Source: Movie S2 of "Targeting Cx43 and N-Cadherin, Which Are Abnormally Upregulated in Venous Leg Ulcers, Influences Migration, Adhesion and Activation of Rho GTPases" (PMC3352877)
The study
The authors examine the gap junction protein Connexin43 (Cx43) and proteins that interact with it in human venous leg ulcers and skin wounds, and use cultured 3T3 mouse fibroblasts to test what these proteins do when a cell layer is wounded.

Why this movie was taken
It is one of the scratch-wound tests in which Cx43 is manipulated. Confluent 3T3 fibroblasts were scratched mechanically and filmed from soon after wounding. Two panels, labelled in the frames: left, p.Sup (control vector); right, Cx43shRNA (cells stably carrying a short-hairpin RNA against Cx43). The images are greyscale, apparently transmitted light, with no fluorescent marker; a 40x objective was used, at 37 °C and 5% CO2. One image every 5 min for 3 h; the movie has 36 frames. No clock or scale bar is visible in the first and last frames. The main text cites Movies S1 and S2 in the opposite order, but the panel labels match the Movie S2 caption.

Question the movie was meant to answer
Does targeting Cx43 affect the movement and shape of fibroblasts at a scratch edge, and if so how?

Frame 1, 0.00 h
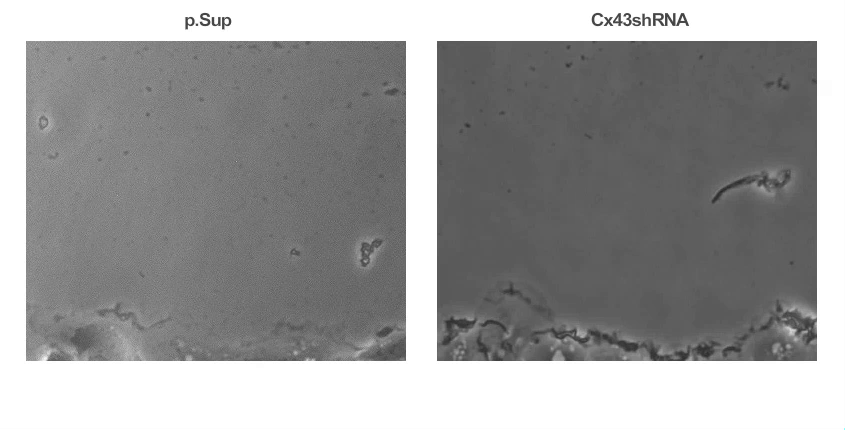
These 3T3 fibroblasts have just lost their neighbours along one side, and the two layers face bare substrate they can crawl into. In a confluent sheet, contacts hold fibroblasts in place: cadherins couple their actin cytoskeletons, and Cx43 channels pass ions and small metabolites between cells. Cx43's cytoplasmic tail also binds scaffold and cytoskeletal proteins such as ZO-1, so knockdown could alter movement through lost coupling, lost binding or both. At a free edge, fibroblasts normally polarise: Rac and Arp2/3-driven actin pushes out a thin lamellipodium, new adhesions grip the substrate, and myosin pulls the body after it. The comparison asks whether less Cx43 changes that advance and the shape of the front cells.

At the start, both gaps are empty of spread cells, and only the margin of each layer is in view. The edge cells are already active or recoiling: dark, crooked folds line the Cx43shRNA margin, probably ruffled or curled-back membrane that looks dark because it is thick. One knockdown cell has a thin, rounded sheet reaching past its neighbours, likely an early lamellipodium. Control cells also show faint flat margins with fewer distinct folds, though weaker contrast may hide some. A single frame cannot show a difference in migration.

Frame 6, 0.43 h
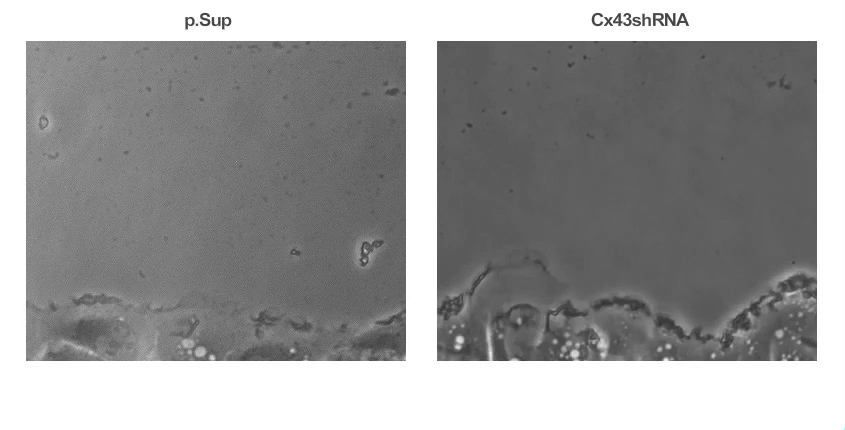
Both layers are now pushing into the gap, and the Cx43shRNA cells are doing so more vigorously. Their front has split into broad, rounded lobes: the early lamellipodium has spread further, and neighbouring stretches have bulged forward while a notch between two lobes has hardly moved. Control cells have gained less ground, holding a flatter front with fainter, patchier folds.

The dark folds along the knockdown margin change shape from one image to the next while the edge advances. This favours active ruffling over recoil from the scratch, which I had left open. Ruffles form when actin polymerises faster than new adhesions can anchor the membrane, so it lifts and folds back. Less Cx43 may therefore raise Rac-driven protrusion or loosen restraint by neighbours; outlines cannot distinguish these. Bright vesicles now fill the view behind the front, some perhaps macropinosomes closed off by ruffles, though forward movement also brings more cytoplasm into view.

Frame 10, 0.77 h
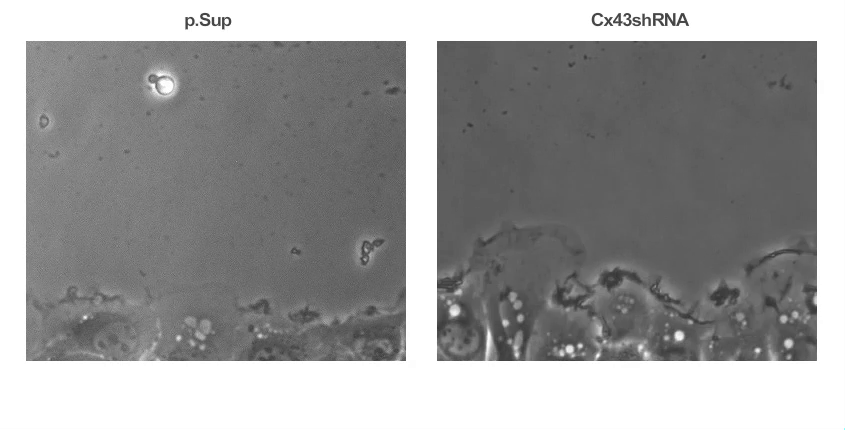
The Cx43shRNA cells keep advancing by extending thin lamellipodia in bursts, and the control cells follow more slowly along a flatter front. In the two leading knockdown lobes, a faint sheet spreads ahead while dark folds break up or are left behind it. One fold forms a ring behind the margin at about 0.60 h, then fragments. This suggests cycles in which actin pushes the edge out, poorly anchored membrane folds back, and adhesions hold enough of the sheet to keep the gain. Bright vesicles near the former ring fit macropinocytosis, but no closure is visible, and control cells have vesicles too.

The notch between knockdown lobes lags, then begins to fill, so neighbours advance out of step. Weaker mechanical coupling could explain this, but so could cell-to-cell variation. Nuclei are now clearer near both fronts, suggesting that bodies follow the protrusions. The bright round cell appearing in the control gap probably settled from the medium, since no edge cell travelled there.

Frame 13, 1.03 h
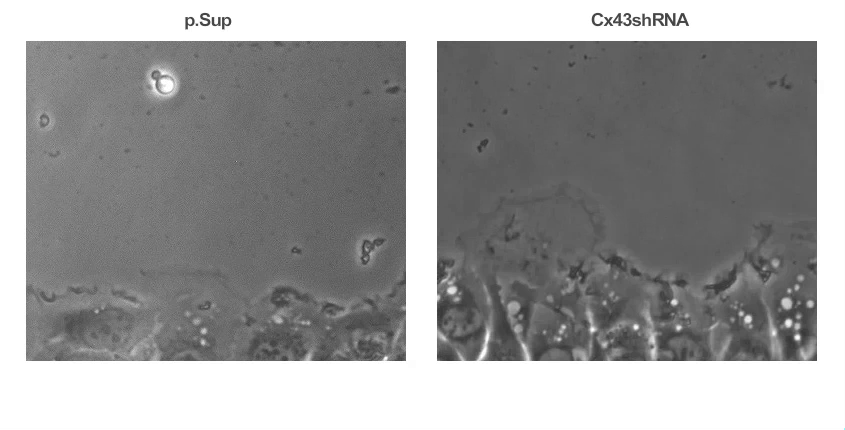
The Cx43shRNA cells are still advancing in local bursts, and the row is now moving as a whole. The lagging notch gains most of its ground early in the interval, while the most advanced lobe keeps gaining throughout and ends in a thin sheet with a faint, scalloped rim. Neighbours therefore still protrude out of step, but the notch cells are not immobile.

In the other lobe, a fold curls into a ring around 0.86 h and moves rearward as the front continues ahead. Large pale vesicles appear beside it, and by 1.03 h the ring is gone and bright vesicles lie behind that edge. This strengthens the case for macropinocytosis, although sealing itself is not resolved.

Bright lateral borders between knockdown cells now run toward the gap, suggesting that the bodies are narrowing and elongating as the front pulls them. Control cells advance less: one extends a faint, smooth lamellipodium, while folded stretches beside it barely move. They can protrude, then, but gain less ground.

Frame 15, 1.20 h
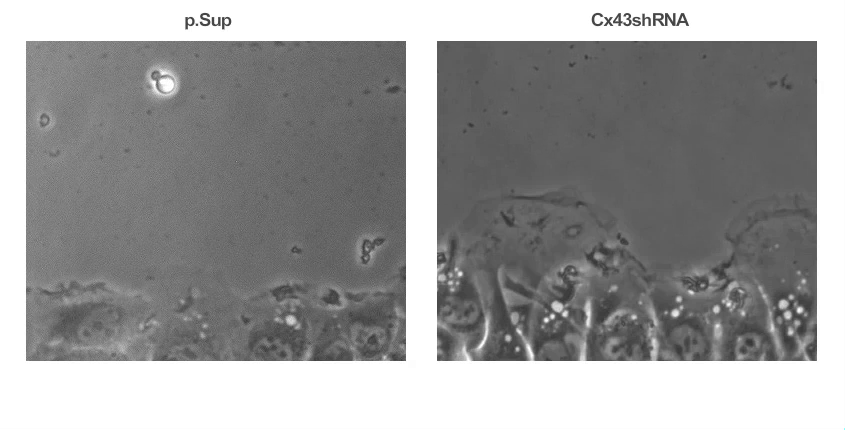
The Cx43shRNA cells have switched which part of the front leads: the lobe that led before has nearly stalled, while the opposite lobe pushes out a broad new lamellipodium. In the stalled lobe, the scalloped rim thickens into a dark fold and a small ring remains in the sheet behind. Actin there is probably still polymerising, but the new membrane lifts instead of sticking. The advancing lobe shows a thin outer sheet ahead of a darker arc, perhaps an older ruffle. Its vesicles stay behind, leaving a clear lamella.

The notch between them gains little ground; its folds collapse into knots and rings, some now behind the edge, consistent with membrane being drawn rearward. Yet three nuclei have come into view behind it, so cell bodies advance even where protrusion pauses, probably through myosin contraction or pushing from behind.

Control cells advance only slightly. Their smooth lamellipodium loses its distinct rim, but a faint trace of it remains at the former position or just ahead, so the sheet has probably flattened rather than retracted and keeps the ground it won.

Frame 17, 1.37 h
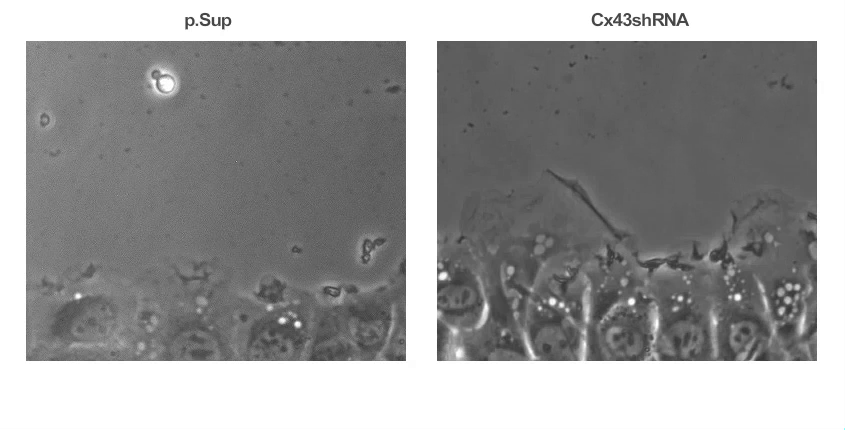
The Cx43shRNA cells spend this interval folding and reworking membrane more than gaining ground. The previously stalled lobe pushes a pointed sheet ahead by 1.29 h, then its flank gathers into one long, straight, dark ridge by 1.37 h. This is probably an actin-rich ruffle lifting along the edge, although a flank pulled taut between adhesions would look similar. Most rings and folds in the sheet behind disappear, and a cluster of pale vesicles appears at its base. Large vesicles also gather behind the other lobe, which ruffles heavily and stops advancing. Both changes fit macropinocytosis, still without visible sealing.

The notch edges forward modestly despite its ragged folds, and the nuclei behind it become more fully visible, so cell bodies keep closing up on the front.

Control cells also ruffle: a middle cell raises a branched fold slightly ahead of its former margin, while its nucleus comes into view. They are therefore advancing, but with smaller protrusions.

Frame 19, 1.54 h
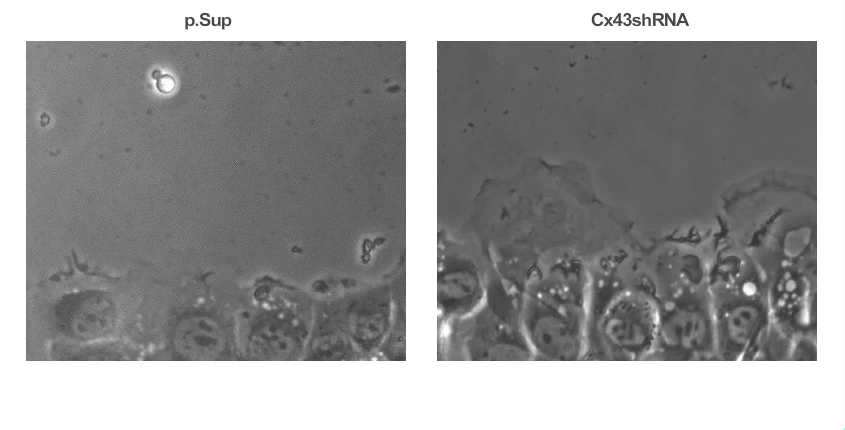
The Cx43shRNA cells turn from folding back to renewed spreading. In the leading lobe, the long dark ridge is gone by 1.46 h, and a thin, uneven sheet lies slightly beyond its former line. That favours a transient ruffle that flattened or folded back over a flank held taut. Folds then appear in mid-sheet and mostly fade, while the pale vesicles at its base vanish. Macropinosomes often shrink or fuse after forming, but these could also have moved out of focus.

The other lobe, stalled before, gains more: it extends a broad, rounded lamellipodium with a dark, scalloped ruffle just behind its rim. Large vesicles persist at its base. The notch also pushes forward, leaving curved folds behind its margin, so more of the row is now advancing together.

Control cells still make small protrusions. One raises a spiky ruffle, while a neighbour's branched fold shrinks. Their nuclei edge forward even though the margin gains little, so control cell bodies are also following the front.

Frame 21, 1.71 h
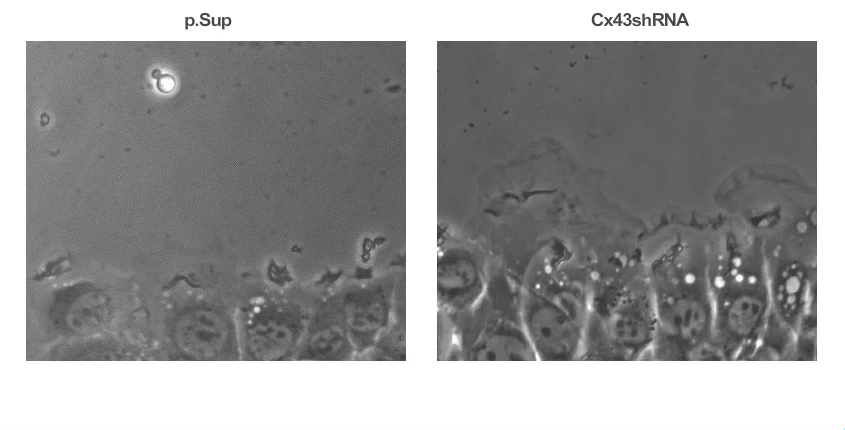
The Cx43shRNA cells now spread and probably take up fluid at the same time. At 1.54 h the two notch cells carried cup-shaped folds; by 1.63 h the cups are gone and bright, round vesicles lie at or just behind their positions, persisting at 1.71 h. This is the best evidence yet for macropinocytosis, in which an actin-driven ruffle closes over medium, although sealing is still not captured and one large vesicle was already there. In the lobe beyond them, a dark fold now wraps a pale space, perhaps another forming cup.

Protrusion continues meanwhile. The notch margin and that lobe raise comb-like ruffles at 1.63 h, then settle into flatter sheets. The leading lobe pushes out a thin sheet ahead of a new long fold, so lifting membrane behind the rim need not stop advance.

Control cells also curl folds and gather vesicles beside one nucleus, and averaged along the row their margin gains about as much ground as the knockdown margin in this interval. Neither ruffling nor advance is therefore unique to knockdown; what stands out there is the larger sheet of the leading lobe.

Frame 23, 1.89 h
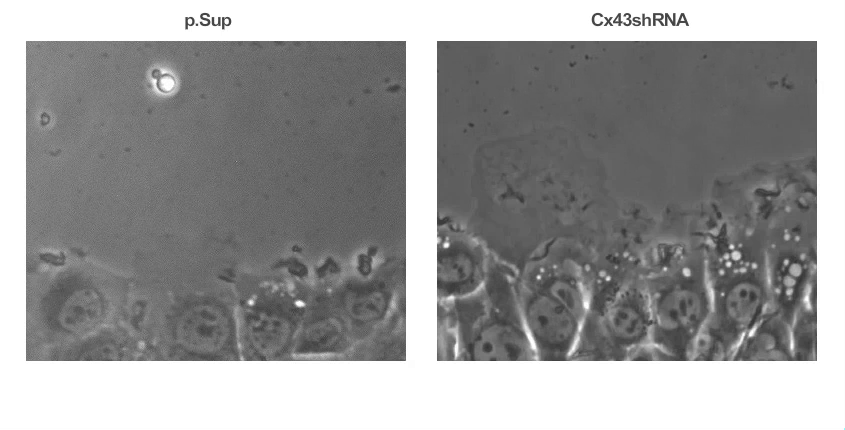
The Cx43shRNA cells convert much of this interval's protrusion into ruffles that curl up and travel rearward, while their bodies catch up with the front. In the notch, the comb-like ruffle rises into a nearly closed loop about a cell wide at 1.80 h. By 1.89 h it has collapsed to a knot farther back, leaving a flat sheet slightly ahead of the old margin. This resembles a circular dorsal ruffle, an actin ring that contracts on the upper surface.

The cup in the adjoining lobe opens around a pale space, then breaks up, and pale vesicles appear behind it, again fitting macropinocytosis. Nearby, a few large vesicles give way to a denser cluster, and a deeper group gains a second large vesicle, probably by fusion or swelling.

The leading lobe mainly broadens as its long fold fragments. Nuclei behind the notch move forward, and a follower's nucleus appears. Control cells reshape their folds and keep creeping forward: one holds a faint flat sheet, and an edge ruffle reaches a clump of debris that had lain fixed ahead of it and seems to gather it in. Control nuclei advance too, a little over half as far as the knockdown nuclei.

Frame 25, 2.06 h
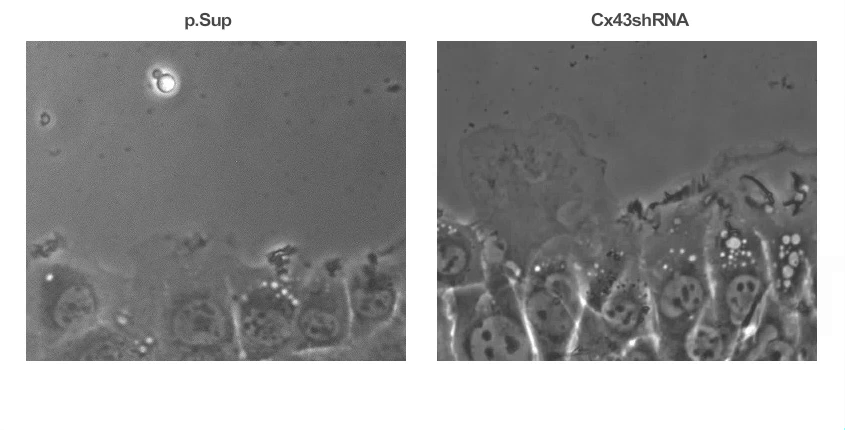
The Cx43shRNA row now moves forward more evenly, as the notch cells gain ground at a steady pace and their bodies lengthen behind it. A crooked fold across the notch at 1.97 h becomes a straighter, comb-like ruffle by 2.06 h, farther forward. The bright lateral border there extends almost to the ruffle, a nearby nucleus is more oval, and nuclei edge forward, suggesting that tension from the front is stretching the cells.

The collapsed loop seen at 1.89 h is gone by 1.97 h, with small bright vesicles at its site. They look smaller by 2.06 h, fitting macropinosomes that formed from a closed ruffle and are shrinking, although sealing remains unseen. The adjoining lobe raises a dark ridge along its rim yet still advances, and paired curved folds behind it may be another cup. The leading lobe widens and develops a two-lobed edge.

Control cells rearrange spiky ruffles and thin sheets. One edge cell carries its ruffled margin forward, but averaged along the row the control margin gains well under half the knockdown distance and the nuclei about half, so here ruffling does not yield comparable spreading.

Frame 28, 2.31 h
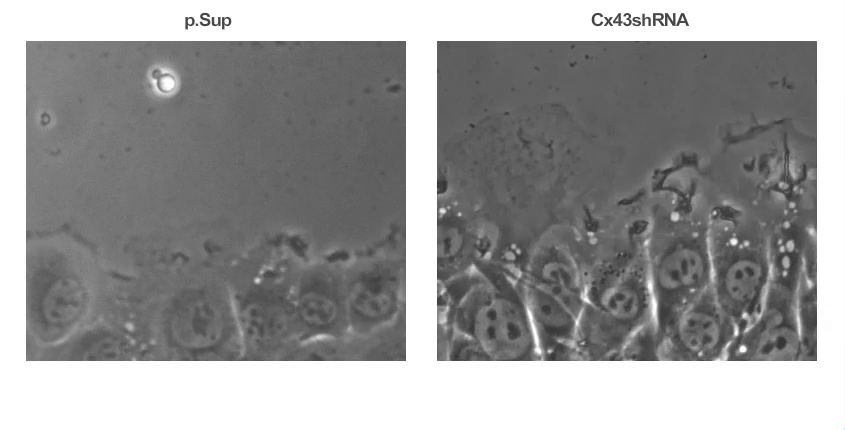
The Cx43shRNA cells keep advancing while folding membrane into cups, and their bodies now keep pace with the front. In the lobe beyond the notch, the paired folds widen by 2.14 h into a spiky crown around a pale space, supporting my earlier reading of a cup. By 2.23 h most of it has gone, leaving small vesicles scattered in the sheet, as macropinocytosis would; new folds rise by 2.31 h. That lobe's rim moves forward throughout, so dorsal ruffling and spreading run in parallel.

The notch's comb-like ruffle becomes an arched, scalloped lamellipodium by 2.23 h, then part of it joins folds behind to enclose another pale space. Nuclei there move clearly forward and lateral borders lengthen, consistent with traction from the front plus myosin contraction. The leading lobe rounds out its two-lobed edge, gaining less.

One control cell replaces its spiky ruffle with a smoother rim and gains some ground, and its neighbours' margins creep forward. Control cells therefore can advance, but still less than the knockdown row.

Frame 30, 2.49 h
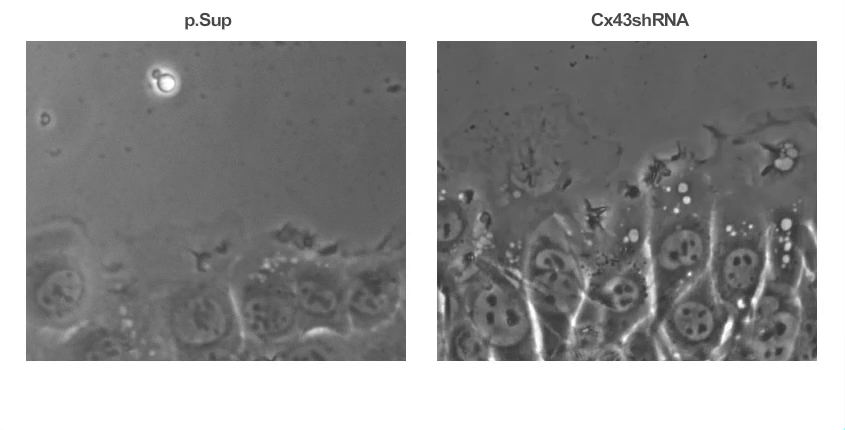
The Cx43shRNA cells keep closing ruffles into probable macropinosomes while their bodies follow the front. In the notch, the folds that enclosed a pale space at 2.31 h collapse into a compact ruffle at the rim by 2.40 h. One large pale vesicle then lies behind it, joined by several by 2.49 h. Beyond the notch, the tall folds clear, then a star-shaped ruffle appears wrapped around large pale vesicles. Here folds and vesicles sit together, strengthening the macropinocytosis reading, though sealing is still unresolved.

The notch cells' lateral borders extend much farther toward the gap, and both their nuclei and a follower's nucleus advance steadily, more than the rim in front gains. Traction and myosin contraction probably pull the bodies into the lamella already laid down. The leading lobe mostly reworks folds mid-sheet without clear gain.

Control nuclei and margins also creep forward slightly, and an arc of vesicles forms behind one folded edge, so fluid uptake is probably not unique to knockdown.

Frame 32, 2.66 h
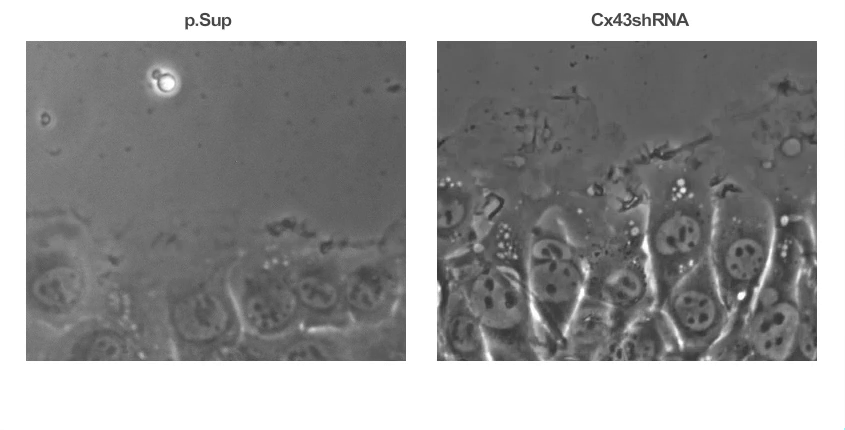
The Cx43shRNA cells provide the clearest macropinocytosis-like sequence so far. In the lobe beyond the notch, the ruffle around several pale vesicles opens wider at 2.57 h; by 2.66 h it has broken down, leaving one large, round vesicle in the flat sheet. This fits folds closing over medium and the compartments fusing, although neither step is resolved. In a notch cell, a few large vesicles give way to a tight cluster of smaller ones, suggesting shrinkage or division.

Spreading continues alongside this uptake: that lobe's rim moves forward, and the notch's compact ruffle becomes a long comb-like fold nearly joining it. Nearby nuclei advance too. Behind the leading lobe, a crescent-shaped nucleus hardly moves while the round one beneath it slides up against it, so this is probably a binucleate cell, or two overlapping cells.

Control cells mostly flatten: a branched fold disappears and a faint sheet remains, while their nuclei creep forward only slightly. Their vesicle arc thins, so those vesicles were also short-lived or moved out of focus.

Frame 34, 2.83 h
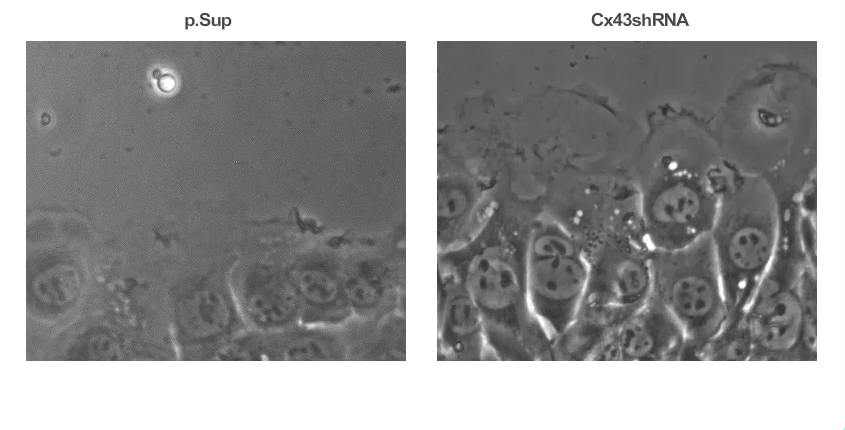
The notch cells now complete a crawling cycle: the front spreads and, in one cell, the rear lets go. That Cx43shRNA cell replaces its comb-like fold with a smooth, arched lamellipodium by 2.74 h, which pushes on to a ruffled, dome-shaped rim by 2.83 h. Its nucleus advances clearly, and its long rear becomes a rounded bright border just behind the nucleus within the last image interval. Myosin contraction and adhesion release probably pulled it in, while the cell behind appears to occupy the vacated space; a shift in overlap could look similar.

Beyond the notch, the rim also surges into a rounded lobe. Its large vesicle gives way to smaller ones, fitting shrinkage or division, before a new fold encloses a pale centre. The leading lobe becomes smoother. Behind it, the paired nuclei now hold almost still, so followers do not move uniformly.

Control cells raise a spiky ruffle and accumulate some vesicles, but their nuclei barely advance.

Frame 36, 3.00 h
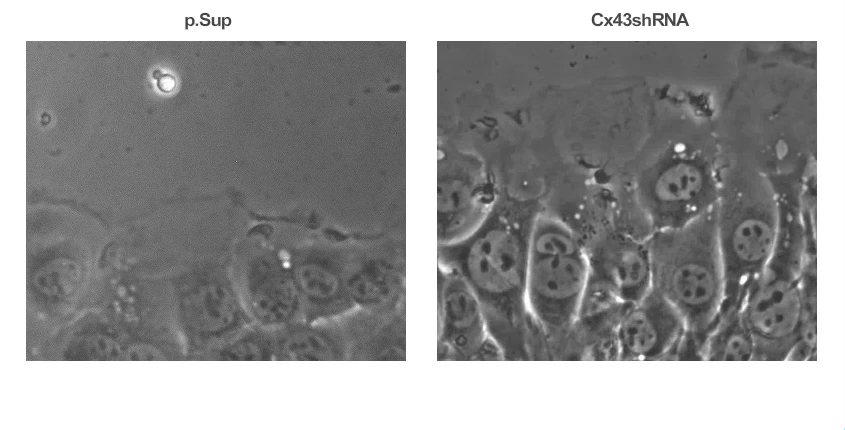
The Cx43shRNA cells finish still spreading, with bodies following the front, while control cells also end on a visible protrusion. The notch cell's nucleus advances and its rounded rear border moves up with it, strengthening the rear-release reading. One lateral border beside its nucleus loses its bright edge by 3.00 h, probably because the cell flattens there. Two adjacent large vesicles become one, fitting fusion.

Beyond the notch, the rim pushes on until it leaves the field. The fold around a pale centre breaks up by 2.91 h, and one oval vesicle lies farther back by 3.00 h, again resembling macropinocytosis. The leading lobe gains little, and the paired nuclei behind it still hold their place.

A middle control cell's broad, thin lamellipodium now shows a clear rim. A fainter rim lay only slightly behind it at 2.74 h, so this is mostly continued slow spreading made easier to see by clearer contrast; control nuclei move little. In this field, Cx43 knockdown goes with larger protrusions and greater body advance, but control cells spread too, and the movie cannot separate lost coupling from lost Cx43 binding.

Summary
Losing neighbours on one side freed the fibroblasts to polarise. Actin pushed out thin lamellipodia, adhesions presumably held some of the gain, and bodies followed, probably by myosin contraction. Both margins started near the same level (0.00 h). By 1.20 h the Cx43shRNA front had split into broad lobes with a lagging notch, while the control front stayed about three times more even. Neighbouring knockdown cells protruded out of step, and the lead passed between lobes. Ruffles repeatedly rose, curled into rings or cups and vanished, often near new vesicles, which fits macropinocytosis (about 1.6–2.66 h). From about 1.9 h the notch caught up, and knockdown nuclei moved steadily toward the gap. Between 2.74 and 3.00 h one notch cell spread, advanced its nucleus and apparently released its rear. Control cells ruffled too and advanced throughout, by similar amounts in each hour, along a flat front whose thin sheets are hard to see until a clear rim appears at 3.00 h. Their nuclei followed at less than half the knockdown pace.

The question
Partly answered. In this field, Cx43 knockdown goes with faster advance: by 3.00 h its front has gained about five nuclear diameters against about two in the control, if both panels share a scale. Part of the knockdown front has by then left the field. Since 1.71 h knockdown nuclei have moved on average a little over twice as far, although the slowest overlap the fastest control nuclei. Shape differs too. Knockdown edge cells make larger, more lobed lamellipodia, and their bodies appear elongated toward the gap, with bright lateral borders (1.20, 1.71 and 2.49 h). The difference is one of degree, and over some short intervals both rows gain equally (1.54–1.71 h). A companion antisense movie from the same study points the same way, and Cx43 siRNA sped scrape closure in human skin fibroblasts (PMC5855826). Cx43-null mouse embryonic fibroblasts, however, protruded more yet closed wounds more slowly and less directly (PMC3194834), so the effect is not general. One field per condition, unequal contrast and no view of Cx43 leave knockdown level and mechanism (channel or binding function) unresolved.

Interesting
1. Ruffles may feed macropinocytosis. Cups collapse where large vesicles then appear (1.63 and 2.66 h), so knockdown might raise fluid uptake or recycle edge membrane. Moderately sure of the process, unsure of any Cx43 link, because control cells also form vesicles beside folds (2.49 h). Test: fluorescent dextran uptake, with and without EIPA, in both lines and after Cx43 re-expression.

2. Knockdown neighbours protrude out of phase before the row evens out (1.20 versus 3.00 h). Weaker coupling could let cells act independently, but so could lost binding: Cx43 lacking its tubulin-binding domain disturbs fibroblast migration (PMC3194834). The timing is clear; the cause is a guess. Test: compare edge velocity correlations across many fields, using channel-dead and tail-deleted Cx43 rescues.

3. Followers differ: one notch cell runs ahead while a crescent-shaped and a round nucleus, once they have closed up on each other, barely move (2.66–3.00 h). A binucleate cell, or two overlapping cells, may be more tightly adherent and hold back its neighbours. Low confidence. Test: nuclear and membrane labels with traction force microscopy.

